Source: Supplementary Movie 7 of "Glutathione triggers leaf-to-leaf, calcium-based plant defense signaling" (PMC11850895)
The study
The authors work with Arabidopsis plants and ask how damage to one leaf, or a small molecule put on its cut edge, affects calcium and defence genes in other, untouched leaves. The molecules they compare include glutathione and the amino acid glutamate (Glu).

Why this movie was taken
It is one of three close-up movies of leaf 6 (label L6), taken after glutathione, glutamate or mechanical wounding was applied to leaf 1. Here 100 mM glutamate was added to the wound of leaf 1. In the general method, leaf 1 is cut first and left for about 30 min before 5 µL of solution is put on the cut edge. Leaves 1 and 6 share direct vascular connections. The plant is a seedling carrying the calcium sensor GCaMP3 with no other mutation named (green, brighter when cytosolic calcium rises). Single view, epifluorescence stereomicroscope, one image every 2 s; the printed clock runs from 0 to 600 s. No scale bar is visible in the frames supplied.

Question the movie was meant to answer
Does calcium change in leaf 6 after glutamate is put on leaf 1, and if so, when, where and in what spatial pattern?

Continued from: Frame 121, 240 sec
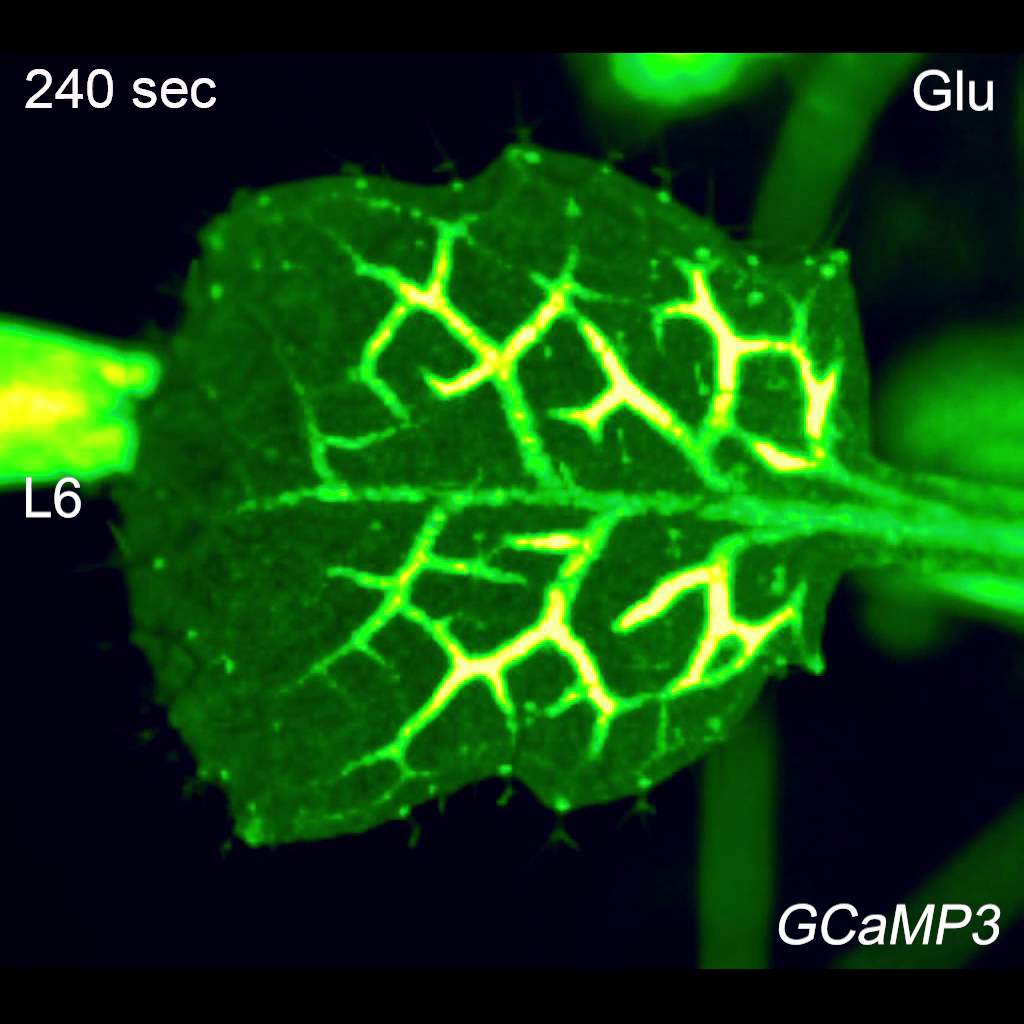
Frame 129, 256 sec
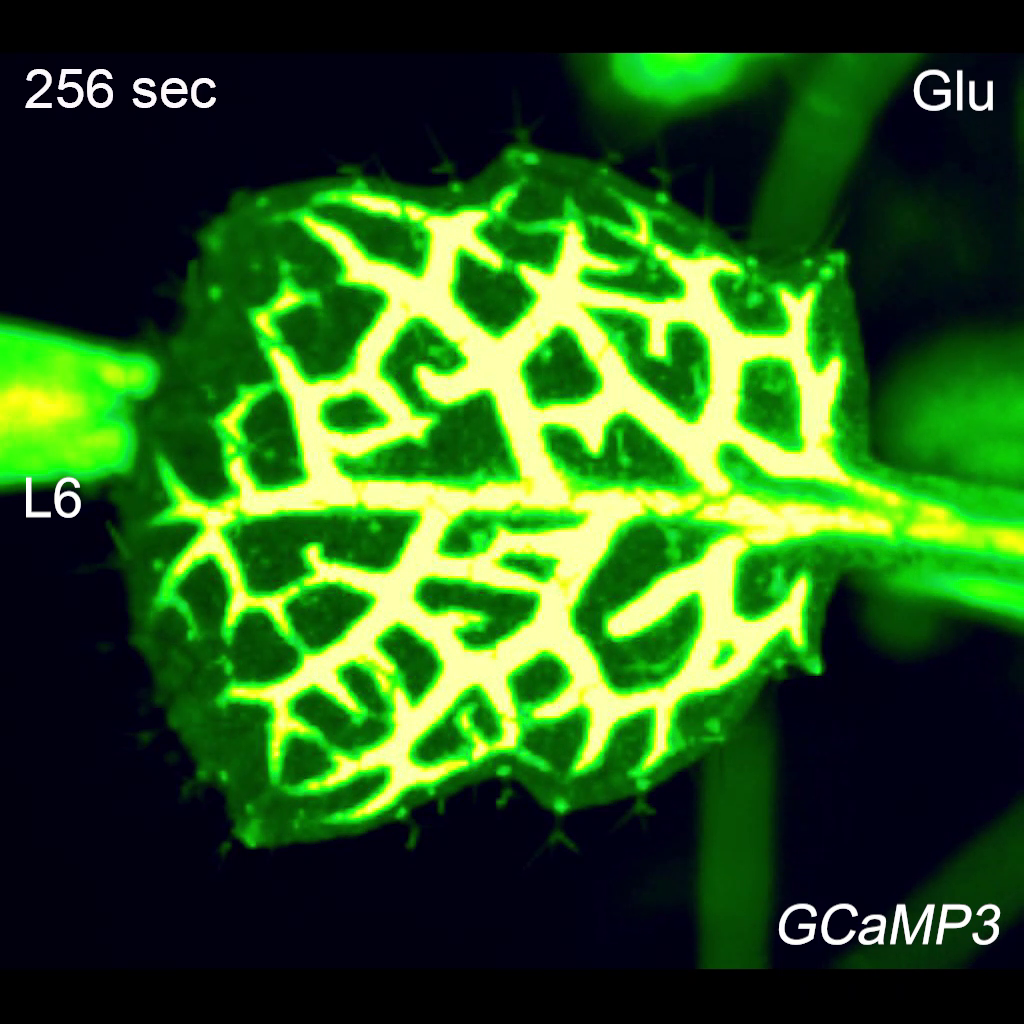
Leaf 6's calcium response now fills most of its vein network, advancing from larger veins into finer ones and toward the tip. About a third of the network was still silent at 240 s; GCaMP3 first appears in many tip veinlets as faint, beaded lines by 246 s, then as continuous strands by 254 s, suggesting that cells along each veinlet join in succession.

The midvein, only moderately lit along its length at 240 s, now catches up with the side veins: its distal part becomes intense by about 248 s, its basal part by 252 to 254 s, and the petiole strands last. This need not be a signal travelling back toward the stem, because weaker signal was already present in the basal midvein and petiole; thicker tissue probably masks early calcium in the deep basal bundle.

Each lit vein also widens, so that nearly half the blade area is now above rest, probably as bundle-sheath or adjacent mesophyll cells admit calcium. Islands of mesophyll and the outermost margin remain dim, so the response is still vein-centred, with entry outpacing removal.

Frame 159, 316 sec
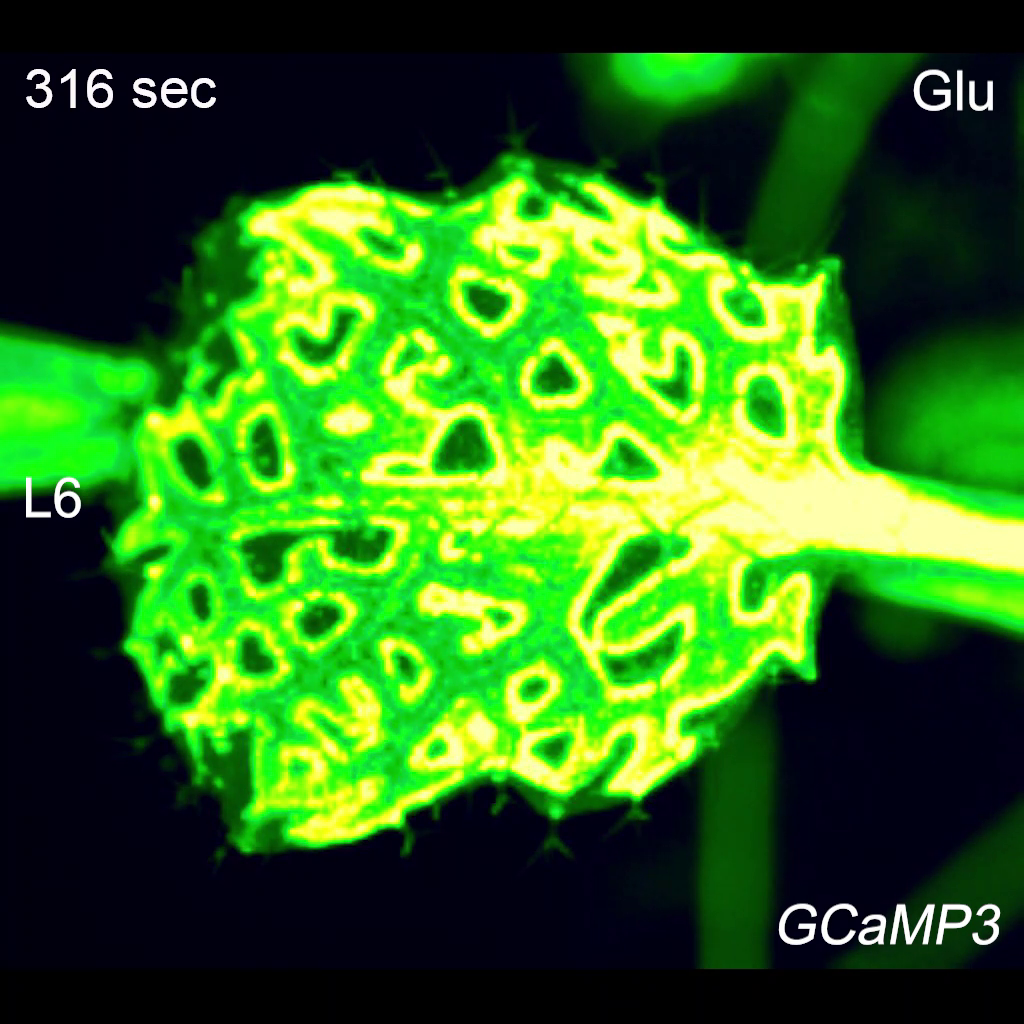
Calcium in leaf 6 now spreads from the veins into the surrounding mesophyll while the first responders recover. Lit zones widen from both sides of each vein, from about half the blade at 256 s to about 70% at 286 s, reaching much of the margin, and then slow, so islands far from veins and two distal marginal patches stay dim. GCaMP3 falls along mid-blade side veins from about 276 s and the distal midvein by 296 s, leaving bright rings around the islands. Each ring probably marks the cells recruited last, with pumps already clearing calcium behind them, though the veins remain above rest.

Glutamate or another activator leaking from veins through the cell walls could drive this spread, weakening with distance. Transfer through plasmodesmata is an alternative, but in other work on wounded Arabidopsis seedlings, narrowing plasmodesmata left both the vascular wave and its spread out of the veins unchanged (PMC9586480).

The petiole and basal midvein brighten further after 256 s and are still intense at 316 s, probably through late onset, prolonged entry or thick tissue. The neighbouring organ beyond the tip is recovering.

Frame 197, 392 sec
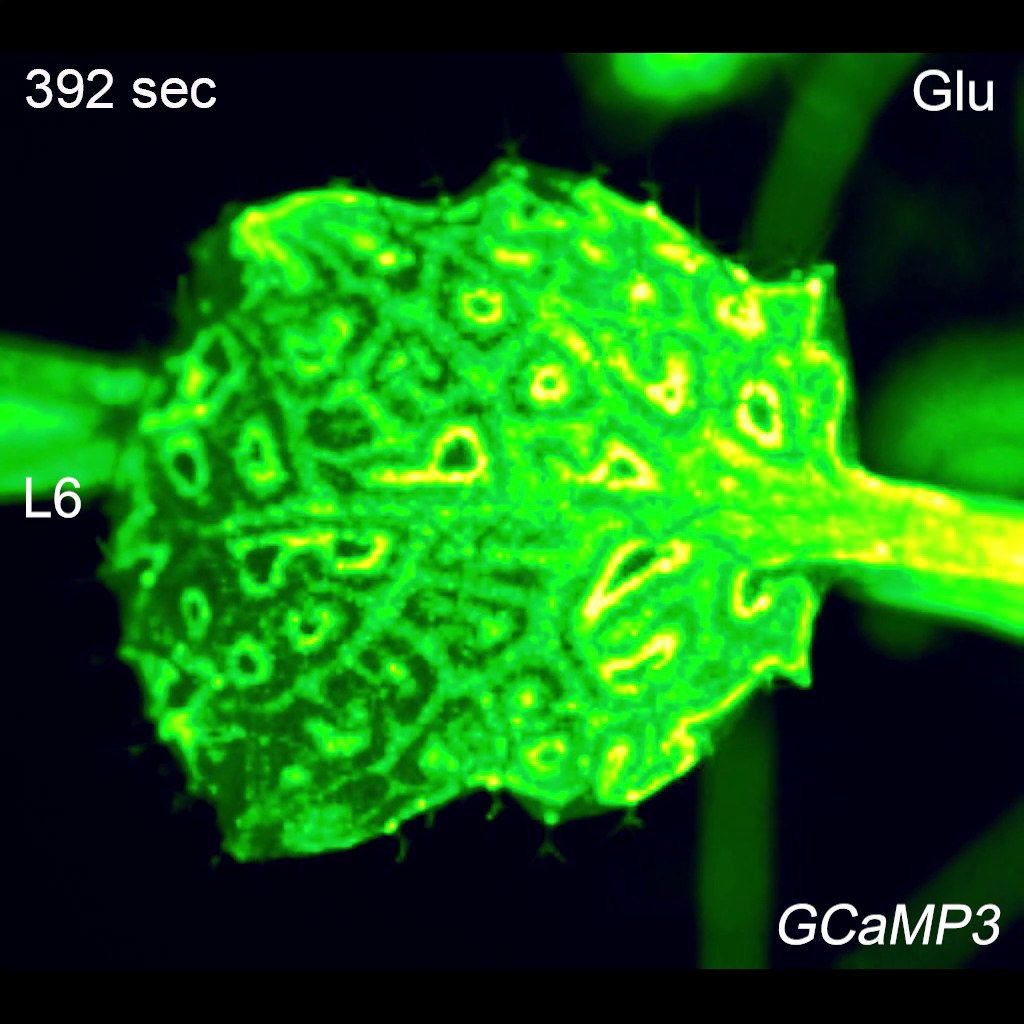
Leaf 6 is now mainly clearing calcium, and the distal blade leads. GCaMP3 falls there in dark bands beside the veins by about 342 s, and these widen and merge by 392 s. The basal blade stays high and the petiole highest, although it drops from its intense level at 316 s. Calcium rose from base to tip but recovers from tip to base, so the base stays elevated longest. Probably it receives more activator for longer, though thick tissue may add signal.

Many bright rings contract into their mesophyll islands, some closing to small spots. The inward front therefore slowed rather than stopped, supporting last-recruited cells at its edge while pumps and exchangers restore those behind. Several larger islands keep a dim centre as their rings fade, as expected if the activator is diluted or used up with distance.

Distal veins remain as thin lines brighter than their flanks, so vascular cells may hold residual calcium, or simply contain more sensor.

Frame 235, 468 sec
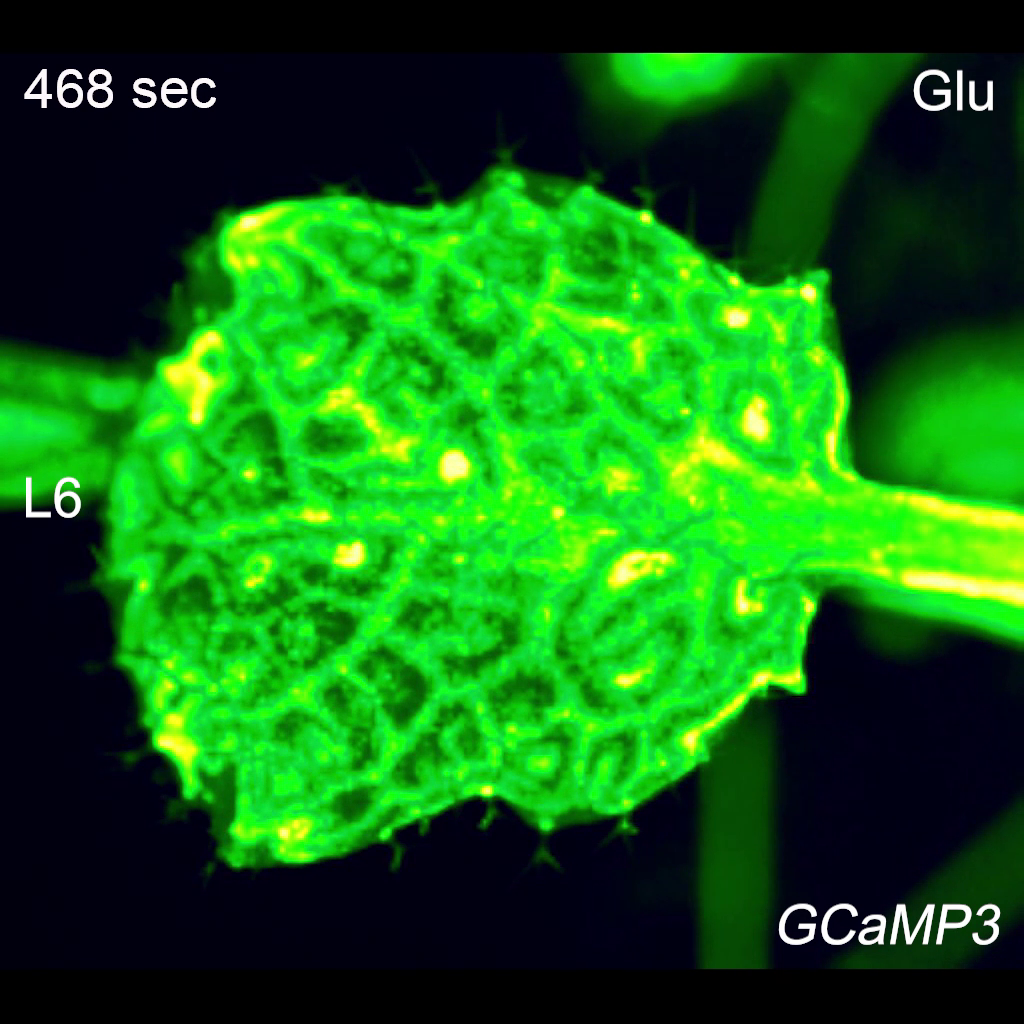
Leaf 6 starts a second calcium rise in its distal blade before the first is fully cleared, so the recovery at 392 s was only temporary there. Distal GCaMP3 bottoms out near 390 s, climbs from about 400 s and is roughly a quarter higher by 468 s: distal veins brighten and thicken, and the dark bands beside them refill, leaving darker polygons of mesophyll between. Points along the distal margin climb too. The basal half keeps falling over the same period, as does the neighbouring organ, so a small general brightening near 418 s does not explain this rise.

Meanwhile the first wave finishes: rings close to spots, several of which then fade. The prominent mid-blade ring fills in by 468 s, so at least some island centres were reached late rather than spared.

The earliest tissue to recover is thus the tissue that rises again. Distal cells near veins have probably regained excitability and are responding to activator still present in or arriving from the vasculature; delayed release within the distal blade is an alternative. No renewed front is seen coming up from the base. The petiole's core dims while its two edges brighten well above their level at 344 s, so calcium there is probably spreading late from the central strands to the outer tissue.

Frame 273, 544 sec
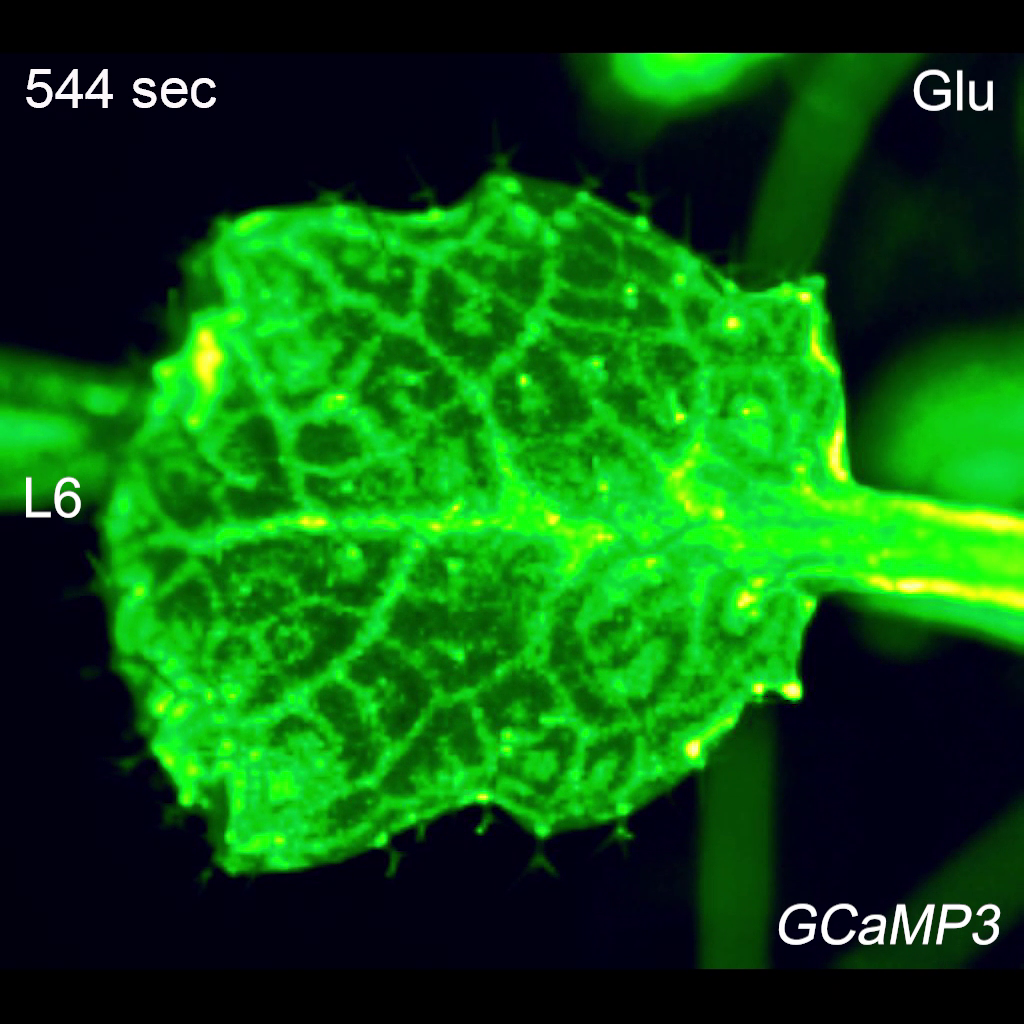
Leaf 6 is clearing calcium from its mesophyll while its veins stay active, so the distal second rise does not grow into another sweep through the blade. GCaMP3 falls steadily in the mid-blade polygons from about 480 s, leaving the midvein, side veins and many veinlets sharply outlined by 544 s. This network was not visible at rest, so greater sensor abundance alone, which I suggested at 392 s, explains it poorly. Vascular cells and their close neighbours probably still admit calcium, or remove it more slowly, while pumps now outpace entry in the mesophyll.

The last-recruited island cells also recover. The intense mid-blade spot is largely gone by 506 s, while the basal one beside the midvein fades only by about 532 s, matching the base's later clearance. The distal corners dim but remain diffusely elevated. One patch on the distal margin, which had grown since about 400 s, is largest near 500 s and then shrinks to about half that area by 544 s while its centre stays intense, so these late-responding cells have begun to recover too. The petiole and basal midvein remain highest, perhaps through continued supply of activator from the stem side, though thick tissue could also contribute.

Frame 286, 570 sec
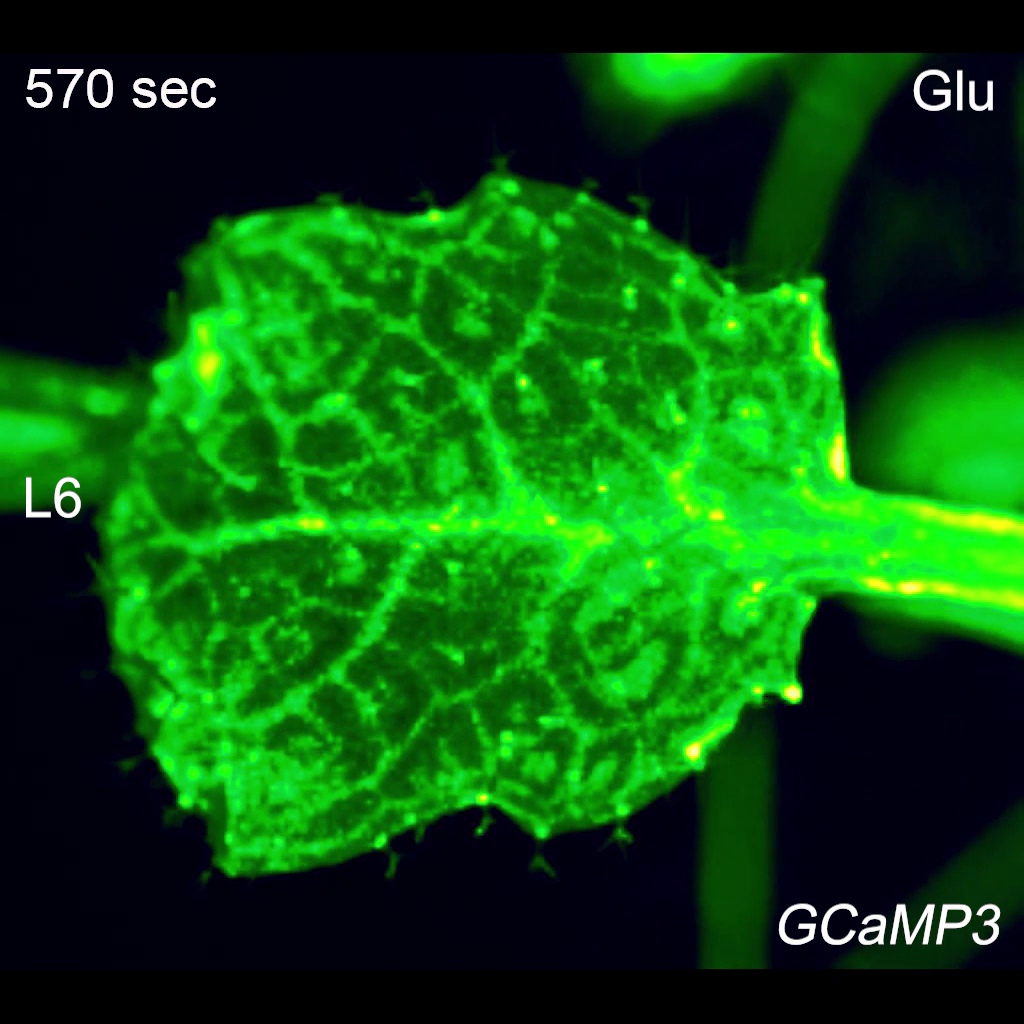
Leaf 6 keeps clearing calcium slowly, with no new wave starting. From 544 to 570 s, GCaMP3 falls further in the mid-blade mesophyll and distal corners. Unrelated stems also dim by several per cent over this interval, so part of the fall is a general loss of brightness, but mid-blade mesophyll and the distal blade lose clearly more than that and are truly recovering. The decline is smooth and has no visible front, as expected if pumps and exchangers are gradually outpacing a shrinking calcium entry.

The veins fade little more than the stems do, so the slightly thinner, fainter veinlets are weak evidence of recovery in the bundle-sheath or other flanking cells. The basal blade likewise hardly changes once the general dimming is allowed for. The intense patch on the distal margin shrinks toward a small core, so at least part of it was a lingering calcium elevation rather than fixed fluorescence.

The petiole remains highest, especially along its edges. Continued entry or slower removal there would fit, although thick tissue still prevents a direct comparison with the blade. The leaf has not returned to its state at clock zero, when this vein network was not visible.

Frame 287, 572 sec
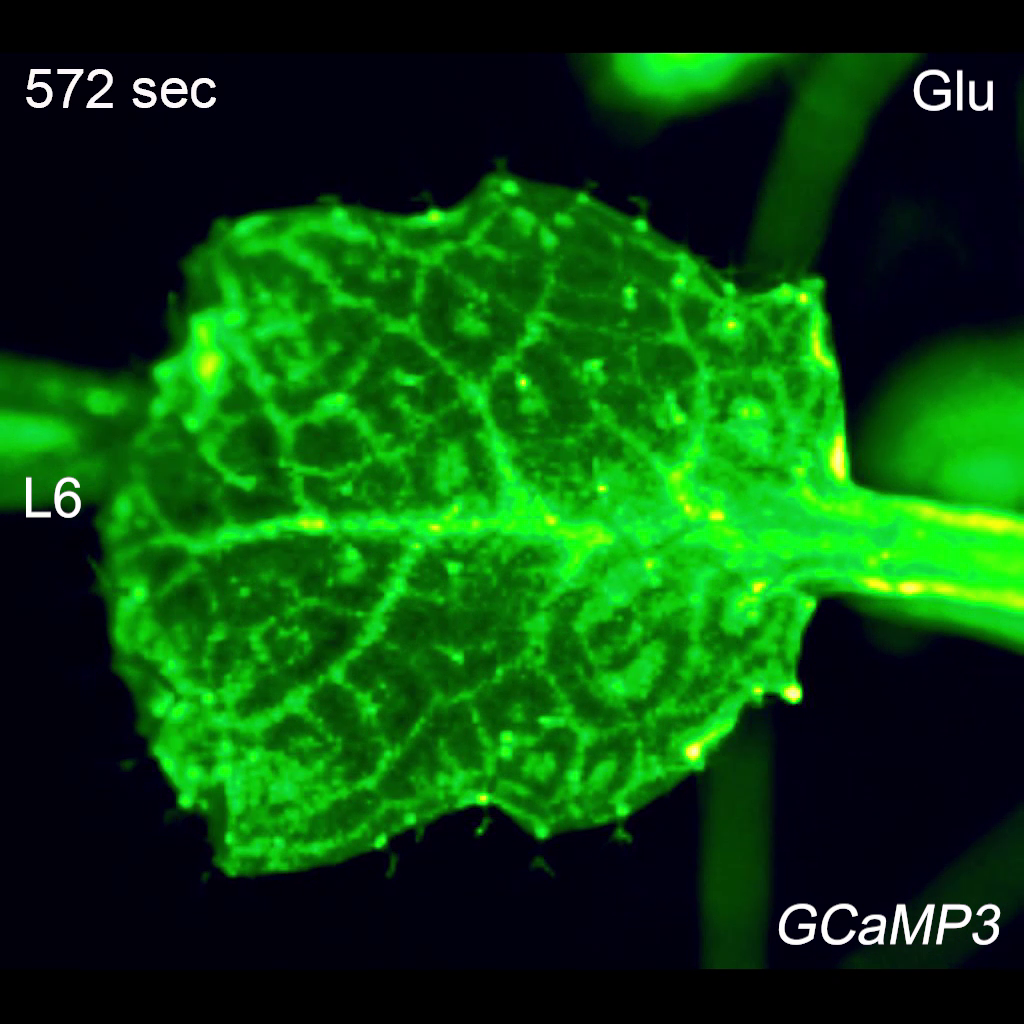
Leaf 6 does not visibly change its calcium state over these two seconds. GCaMP3 still outlines the midvein, side veins and veinlets against dimmer mesophyll, the petiole edges remain the most intense, and the core of the distal marginal patch persists. The blade looks slightly darker, but unrelated stems, the neighbouring organ and leaf 6 all darken together by a similar amount, so this is a drop in overall brightness and shows neither further clearance nor renewed entry.

This stillness fits the slow late decline: calcium entry and removal are probably close to balance in the vein-associated cells, with pumps only slightly ahead, so a net fall needs tens of seconds to show. By contrast, the first rise lit new veins within a few seconds. No front leaves the petiole or the still-active veins, so there is no sign of a third rise.

